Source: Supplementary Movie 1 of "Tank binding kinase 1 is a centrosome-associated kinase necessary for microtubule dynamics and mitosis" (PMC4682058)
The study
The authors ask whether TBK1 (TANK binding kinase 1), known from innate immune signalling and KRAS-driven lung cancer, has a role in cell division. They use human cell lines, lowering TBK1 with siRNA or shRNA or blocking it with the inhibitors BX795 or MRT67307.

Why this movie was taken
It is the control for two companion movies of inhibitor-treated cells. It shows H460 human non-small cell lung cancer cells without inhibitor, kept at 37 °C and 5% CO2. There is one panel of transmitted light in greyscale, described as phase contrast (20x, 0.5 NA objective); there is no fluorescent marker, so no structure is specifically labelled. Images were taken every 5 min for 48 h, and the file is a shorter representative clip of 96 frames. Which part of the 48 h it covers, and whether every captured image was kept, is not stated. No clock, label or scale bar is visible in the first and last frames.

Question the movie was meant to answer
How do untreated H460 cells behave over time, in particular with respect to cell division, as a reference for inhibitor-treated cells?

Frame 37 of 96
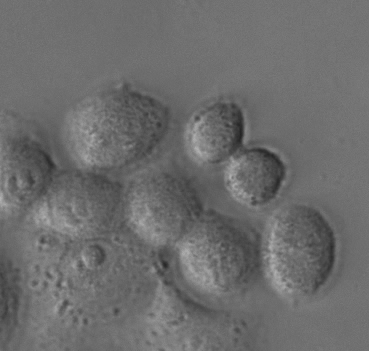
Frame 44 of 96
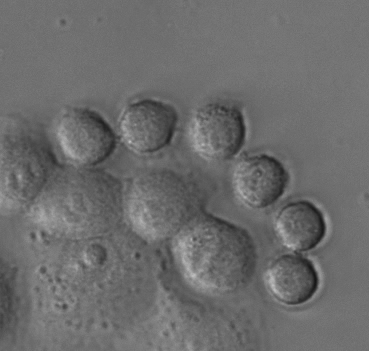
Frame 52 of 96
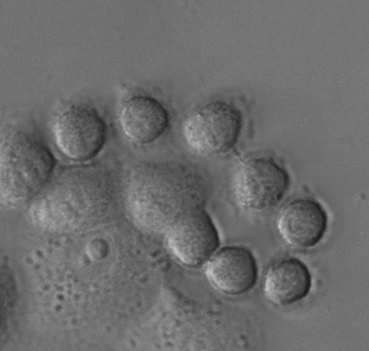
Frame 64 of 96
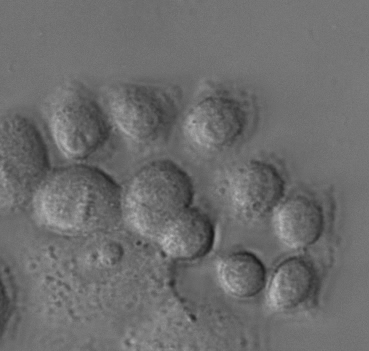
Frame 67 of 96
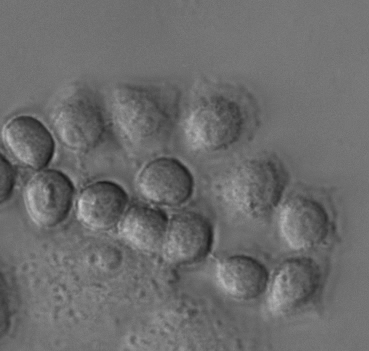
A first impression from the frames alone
Mitosis passes from the free border inward through adjacent cells. Frames: the three cells facing open substrate divide first (about 34-35 and 41). The cell touching the right pair follows (49-50), then its domed neighbour, the banded cell and the left border cell (66-67), and probably a partly hidden cell (about 77). Each new group mostly touches the previous one or the space it vacated, and the fourth cell is visibly swollen by frame 44, soon after its neighbours shrank. The notes discuss relatedness but not the spatial order. Established: in other epithelia, stretch can push G2 cells into mitosis through Piezo1. Inference: daughters that contract may stretch or free the next cell, so division relays through contact. Shared ancestry with sister pairs lying side by side could give the same pattern, and seven events in one selected clip are few.

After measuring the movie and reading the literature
Near-synchronous divisions in a small tumour-cell island
In one film of one island, seven neighbouring lung-cancer cells divided within about three hours, roughly from right to left, but the timing does not show that one division sets off the next; related cells keeping similar clocks is a simpler, untested explanation.

Two things the claim needs could not be tested: the lineage of these cells, whose births precede the clip, and any repeat or intervention in untreated H460 cells. What follows rests on seven divisions in one selected clip.

The movie shows a small island with open substrate above and to the right. The upper-right cell cleaves at frame 34, the upper-left and right cells at 41, the lower-right one at 49, and the domed, left-border and banded cells at 66-67. Seven of eight claimed events are real. The eighth, at 77, is only the border between two daughters already separate at 67.

The order has a direction: a plane of time, mostly right to left, fits better than about 97% of shuffles (p = 0.027, hand-placed positions). "Border first" is weaker, because the left-border cell also faces free substrate and is among the last; counting it gives p = 0.086. "Through adjacent cells" is weaker still: 27% of random orders pass on a generous neighbour graph, and the first cell and the right cell have visible gaps around them. Distance does not predict time difference here (p = 0.17) or in ten HeLa divisions (p = 0.30). That also counts against my own reading, since close relatives should lie close together.

Mitotic entry is more telling than cleavage. Nuclear features vanish and outlines widen at about frames 28, 34, 35, 41, 59, 59 and 60. The fourth cell's swelling is this entry. Three of seven cells enter within a frame of a neighbour's cleavage, the best evidence for a relay, but borderline (p = 0.063, graph drawn afterwards). That delay is 0-5 min, whereas stretched epithelium gave its mitotic burst after 1 h. The last three enter together, 10-19 frames after any neighbour cleaved; this delay would fit stretch, but three at once is not a staggered chain.

Near-synchrony among relatives is the simplest account (about 55%). Cycle lengths in human neuroblastoma cells correlate out to second cousins, and small islands are often clonal (established knowledge). Kinship here is inferred. Chance in a clip chosen for its divisions, or a mild advantage for cells with free space, remain open. Static texture shows no break at 40/41.

The passages, Figures 2-3 and legends I read in the source paper do not discuss order or synchrony in this control; the remaining figures were judged by caption. Seen: a burst of seven divisions with a loose direction. Untested: its cause. The relay is not supported, though not excluded.

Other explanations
1. Contact or stretch relay (about 7%). For: 3 of 7 entries (C, B, D) within 0-1 frame of a neighbour's cytokinesis, p = 0.063 on a post hoc graph; the lags of E, F and G (50-95 min) fit the 1 h stretch timing and are not excluded. Against: no visible contact for A-C or A-B; near-zero lag for C, B and D; E, F, G together; no clustering in HeLa. Not tested: stretch, Piezo1, ablation.
2. Position effect without a relay (about 15%). For: A, B, C first of 7; planar gradient p = 0.027; boundary-zone cycling in MDCK. Against: G faces open substrate and is among the last; p = 0.086 with G included.
3. Chance order in a clip chosen because it has many divisions (about 20%). For: 7 events, one clip, null Mantel test, 27% of random orders adjacent. Against: planar gradient p = 0.027; A, B, C first at 1/35.
4. Editing or frame loss (about 3%). The lowest texture correlations (53-54, 87) do not fall at division frames; evenly dropped frames would not be seen.

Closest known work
Nearest for the explanation: PMC7018508 (opened, passages): live lineages of human neuroblastoma cells; cycle lengths correlate among relatives to second cousins, with no spatial inhomogeneity found. Same: near-synchrony expected among relatives. Differs: full trees and another cell type; here kinship is unknown.
Nearest for the relay: PMC7617330 (opened, passages): dense MDCK cells halted in G2 enter mitosis after wounding or 1 h of stretch through E-cadherin/Wee1; cites Gudipaty 2017 for Piezo1. Differs: tissue-scale, no division-to-division relay.
PMC7498264 (opened, passages): expanding MDCK sheets, boundary zone rich in cycling cells. Differs: large sheets, tens of hours.
PMC10530101 (abstract only): recalls stretch, Piezo1 and ERK promoting mitosis. PMC13473582 (abstract only): clonal stromal colonies and cycle synchronisation.
No paper on a mitotic relay between adjacent cultured cells appeared in checks. What would be left as new is only that relay, and it is not supported here.

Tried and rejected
Automatic texture mask for cell area: computed but not used, so entry was read from strips and kymographs. First E, F and G strips were mis-centred and redone. Positions and neighbour graphs were placed by hand after the order was known, so p values are guides. Event at 77: rejected. Splice at 40/41: no sign. Mantel clustering test: null in both movies, which counts against my kinship reading as well as the relay; with 7 and 10 events it has little power and no positive control was run.

